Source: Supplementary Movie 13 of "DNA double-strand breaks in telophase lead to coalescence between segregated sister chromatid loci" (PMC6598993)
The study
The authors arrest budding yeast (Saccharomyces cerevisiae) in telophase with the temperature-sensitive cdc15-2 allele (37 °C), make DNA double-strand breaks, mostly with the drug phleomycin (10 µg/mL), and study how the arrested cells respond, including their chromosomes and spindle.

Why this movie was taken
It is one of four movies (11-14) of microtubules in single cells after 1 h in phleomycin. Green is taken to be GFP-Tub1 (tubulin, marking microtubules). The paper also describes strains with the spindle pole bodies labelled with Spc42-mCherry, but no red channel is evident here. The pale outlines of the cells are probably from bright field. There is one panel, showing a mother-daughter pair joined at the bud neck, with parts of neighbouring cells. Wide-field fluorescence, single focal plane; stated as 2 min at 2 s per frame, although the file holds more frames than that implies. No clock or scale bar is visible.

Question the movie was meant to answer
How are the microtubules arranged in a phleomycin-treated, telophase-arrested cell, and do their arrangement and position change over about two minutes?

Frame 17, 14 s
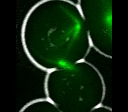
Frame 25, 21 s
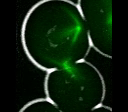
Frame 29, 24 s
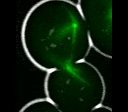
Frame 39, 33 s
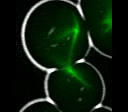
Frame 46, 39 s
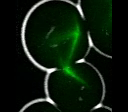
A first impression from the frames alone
Two separate arrays become one continuous bundle, filling in from both ends. Seen: at 13-20 s the two arrays move differently and no continuous link is resolved. At 23-27 s a faint strand lines up with both. Signal then extends from the larger cell's arm and from the neck, and by 33-34 s the gap is filled although the rest of the cell is bleaching. Afterwards the foci mostly move together. Established: interpolar microtubules are held by midzone crosslinkers such as Ase1, and a broken telophase spindle is not normally expected to rebuild. Inference: half-spindles may recapture each other during the arrest and restore mechanical coupling. The change from independent to shared movement supports this more than brightness alone does. A thin, persistent bundle tilting into focus remains a strong alternative.

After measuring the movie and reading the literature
Two separate microtubule bundles appear to join
In one yeast cell held late in mitosis with damaged DNA, signal fills the gap between two separate microtubule bundles within about half a minute, which the authors already describe in the movie's legend as detached bundles becoming attached again.

Three tests that would settle this cannot be run on a single-plane, single-colour movie: z-stacks, a crosslinker or pole marker, and cutting the link. A fourth, pole coupling, came out mixed.

What is seen, in 1 of 1 cell, is that the gap fills. The weakest point between the two microtubule foci stays near 10 grey levels until 26 s, then reaches 33 at 33 s and 70 at 52 s while the cytoplasm bleaches. As a fraction of the dimmer focus it goes from 0.05-0.07 to 0.45. The same measure reads 0.16-0.37 all through Movie 11, which has a continuous spindle, and never more than 0.03 in Movie 14, which has none. The middle fills last, with growth mainly from the upper arm and a stub from the lower focus. A band across the gap gains 3.0-3.5 fold at three widths, which argues against refocusing alone. But the same band was also bright in the first, blurred images, and a faint ridge may have been present all along.

Motion changes in this cell: step correlation 0.01 before 30 s and 0.54 after 33 s, p=0.015, with steady outlines. It should not be leaned on too far. Movies 11 and 14 behave as expected, but in Movie 12 steps with more link signal are less correlated (-0.29) than the others (+0.32). Agreement is therefore 2 of 3. Coupling may lag the link, but linked stretches also give low short-window values, so the lag is only a hint.

A second arm of the lower focus swings from about 195 to 252 degrees and joins the link by 46 s. It exists beside the link from 23 s, so the link is not just that arm rotated.

The best reading is that fibres from both poles meet and bundle, at about 58%. A thin, slack bundle that thickens or comes into focus stays at about 35%. Crosslinking, a real break beforehand and dependence on phleomycin are untested; there is no mock tubulin movie. Fig. 6a shows Cin8 leaving the spindle in most treated cells, so what would hold a rejoined bundle is unknown.

The authors know of the event. The Movie 13 legend says that detached interpolar microtubules 'get eventually attached again', and Supplementary Fig. 10 points to it. Figs 5 to 8 do not plot it. The nearest mechanism in print is pivoting and alignment in fission yeast spindle reassembly, PMC6533735. What remains is a set of measurements in one cell.

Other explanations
1. A thin or slack unbroken bundle that thickens or tilts into focus, about 35%. For: faint ridge before 26 s, single focal plane, blurred early images, a higher band sum at 0-3 s than at 15-22 s, correlated motion not a reliable sign of linkage (Movie 12). Against: the gain holds at three band widths, whereas pure refocusing should largely conserve the sum unless blur spills outside 36 px; narrow half-widths of the foci are steady at 17-42 s (3.4-4.3 px).
2. Astral fibres overlapping in projection without being crosslinked, about 7%. For: phleomycin cells have prominent astral fibres, and in Movie 12 apparent contact goes without shared motion. Against: a straight pole-to-pole line lasting over 60 s here.
3. Bleaching, display scaling, drift, repeated frames: rejected.

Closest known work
PMC6598993 (source, opened): the same event, in the movie legend; not measured there.
PMC6533735 (opened at passages): nearest mechanism. Fission yeast re-forming spindles after cold: microtubules pivot, meet obliquely in 21 of 31 cells and rotate into one bundle. Same: search, contact, swing into line. Differs: species, early mitosis, depolymerised spindle, no DNA damage.
PMC9018073 (opened at passages): loss of overlap collapses fission yeast anaphase spindles; no rejoining in the passages read.
PMC3983083, PMC12604858, PMC11253511: search openings only.
Left as new: only the measurements of link signal, motion and arm angle, in 1 cell.

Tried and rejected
Coupling as general proof of linkage: withdrawn, since Movie 12 goes the other way. Fivefold gain quoted in the first version: replaced, as it used the lowest baseline and a single peak image; against the 5-26 s mean it is 3.0-3.5 fold. Delay of coupling behind the link: downgraded. Drift, bleaching, scaling, tracking-box edges: excluded. Minimum-cost path as proof of an early link: not decisive, as it also runs through blur. Link as one rotated arm: rejected, because link and arm are separate peaks from 23 s.

